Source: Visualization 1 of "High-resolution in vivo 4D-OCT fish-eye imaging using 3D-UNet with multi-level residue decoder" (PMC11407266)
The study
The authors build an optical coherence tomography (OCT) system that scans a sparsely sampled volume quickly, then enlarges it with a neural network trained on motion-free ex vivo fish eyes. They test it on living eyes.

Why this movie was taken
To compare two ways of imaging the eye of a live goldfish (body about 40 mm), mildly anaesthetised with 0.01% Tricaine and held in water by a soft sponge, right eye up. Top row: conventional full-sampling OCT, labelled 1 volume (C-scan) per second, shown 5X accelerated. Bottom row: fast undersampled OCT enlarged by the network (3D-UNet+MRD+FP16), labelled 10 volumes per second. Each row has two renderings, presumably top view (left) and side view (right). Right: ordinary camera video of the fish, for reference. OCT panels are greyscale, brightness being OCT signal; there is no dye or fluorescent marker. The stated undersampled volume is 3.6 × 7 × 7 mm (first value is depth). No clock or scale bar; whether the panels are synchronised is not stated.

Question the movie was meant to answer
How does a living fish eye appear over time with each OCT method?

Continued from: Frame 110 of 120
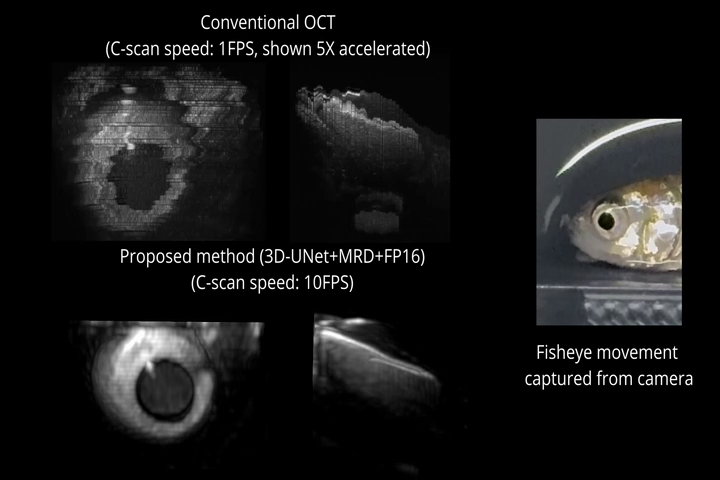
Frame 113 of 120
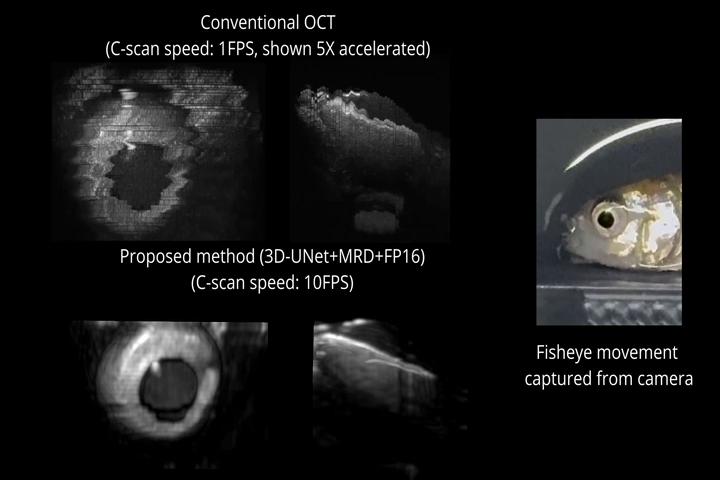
The goldfish starts another breathing stroke, and its eye is probably displaced again after the brief calm. In the fast reconstruction, the round pupil gives way to one with a flat upper edge and a narrow notch offset below its lower margin, while the iris beside it steps sideways. A similar shape appeared in the previous run of displacements, about five movie frames earlier. A stroke takes nearly nine, so this recurrence is faster than one whole breath, though different phases of a stroke could each move the eye. Iris and pupil shift sideways slightly together without an obvious change in pupil size, again favouring displacement over constriction.

On camera a highlight appears at the mouth, the snout becomes blunter and highlights over the gill cover change while the eye hardly moves, which fits jaw and gill-cover movement. The bright spot at the pupil margin shortens; if it is a corneal reflection, the earlier slight tilt has probably partly reversed.

The second line in the side view stays sharp despite a new dark gap in the deeper tissue. The slow panel repeats a volume first shown around frame 16, so its coarse teeth and larger waves are not a new change.

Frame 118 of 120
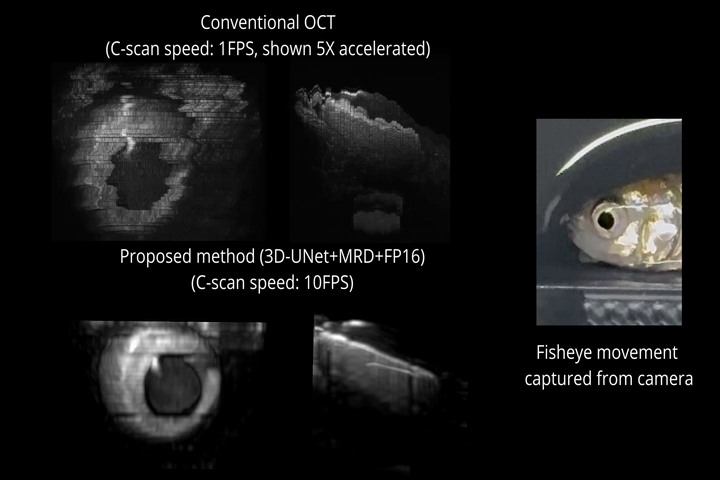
The goldfish's eye steadies for about one fast volume and is then displaced again while the mouth moves into another phase of the buccal stroke. In the fast reconstruction, the notch below the pupil closes into a nearly round margin within a smooth iris. The next volume cuts the lower margin flat and breaks the upper iris, where the pupil edge steps sideways. Pupil size hardly changes, so the eye was again probably shifted during the scan rather than its iris constricting. This break differs from the recent notched form, so a rhythmic motion need not repeat at the same scan level.

The bright spot at the pupil margin shortens in the round volume and lengthens in the broken one; if it is a corneal reflection, a slight tilt probably returned.

On camera the mouth highlight vanishes and the blunt snout becomes more pointed, with little eye movement, consistent with jaw movement in breathing. The slow panel repeats a volume first shown around frame 21, so its broad, uneven steps carry no new information.

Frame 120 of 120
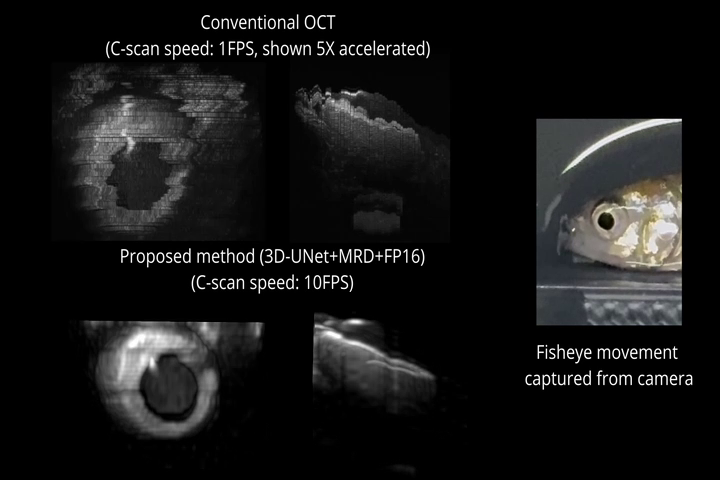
The goldfish ends the movie still breathing, with its eye steadier as another buccal stroke extends the jaws. In the fast reconstruction, the flat lower pupil margin becomes a smooth arc within a continuous lower iris, and the broad step in the upper edge shrinks to a small bump. Iris and pupil shift slightly sideways together at nearly constant size, so the eye was probably displaced less during this scan rather than its iris reshaping. The side view's outer gap closes, but its surface gains a slight undulation where the second line begins, so some motion along depth probably remains.

On camera, the snout then pushes forward, with a highlight at the mouth and altered highlights over the gill cover, while the eye hardly moves. The fast view stays essentially unchanged during this stroke, but it may be the same volume shown again, so this cannot show that the eye was undisturbed. The slow scan has not refreshed and adds no evidence.

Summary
The goldfish eye is a camera-type eye: light crosses a transparent cornea and passes through the iris opening to a nearly spherical lens. The iris backscatters strongly, probably from guanine crystals as in zebrafish (PMC6097150), and rings a dark pupil. In teleosts generally, focusing moves the lens, and pupil responses are limited.

Light Tricaine anaesthesia did not stop buccal pumping: the mouth extended and withdrew regularly throughout, about once per 8.7 frames, and the eye bobbed slightly on camera with each stroke. In the fast scans the eye was shifted repeatedly, sideways and along depth. Breaks crossed the iris at changing levels, heavily at frame 88 and less by frame 93, while the pupil radius stayed within about 4% of its median, which argues against constriction.

The shifts within the fast scans follow a steady rhythm of about 8.3 per nominal second, both sideways and along depth, and the slow scan independently shows about eight sideways swings per nominal one-second volume. The camera's breathing is about 2.7 strokes per second on the same time scale, and no comparable rhythm at that rate appears in the OCT. Breathing is therefore not established as the main cause of the breaks; tremor, small eye rotations or vibration are possible. Some of the alternation between calm and broken views may come from each scan catching a fast rhythm at a different phase.

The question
The movie answers it partly. With conventional OCT, the living eye appears as a torn iris around a toothed pupil whose outline changes between volumes (frames 1, 25, 35, 45), so movement outpaces the scan. This panel holds only ten different volumes, which repeat from frame 49, so its later changes are not new evidence. With the fast method, whose volumes do not repeat, iris and pupil form a recognisable, often round structure whose shifts can be followed (frames 1, 73, 93). It is not motion-free: frames 54 and 88 show clear breaks, and frame 120 a bump at the pupil edge. Some smoothness may come from the network, as no motion-free reference of this eye is shown. Uncertain synchrony prevents matching each break to a breath.

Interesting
1. The OCT rhythm is close to three times the camera's breathing rate. Either the eye really shakes about eight times a second, or the camera video runs about three times slower than the OCT and each swing is a breath. Eight breaths a second would be very fast: rates of about one per second are reported in some catfish (PMC7541337). I am confident of the two rhythms, but not of their link. A shared clock, vibration recording and brief, ventilated neuromuscular block would separate these.

2. The pupil keeps its size while iris and pupil shift together. This could reflect a weak pupil response, steady light or anaesthesia. I am confident of the stability, but not of its cause. Light steps at several Tricaine doses, with pupil area measured, would separate these.

3. A second line under the surface is distinct in about four fifths of fast volumes and nearly merges with the surface when the eye is displaced to one side. It is probably a real surface that moves with the eye, perhaps iris or the front of the lens. The slow side view also shows a layered band far below, which may be the back of the lens, retina or an imaging reflection. My confidence in these identities is low. Distortion-corrected sections, a changed reference-arm position and histology of the same eye could identify them.

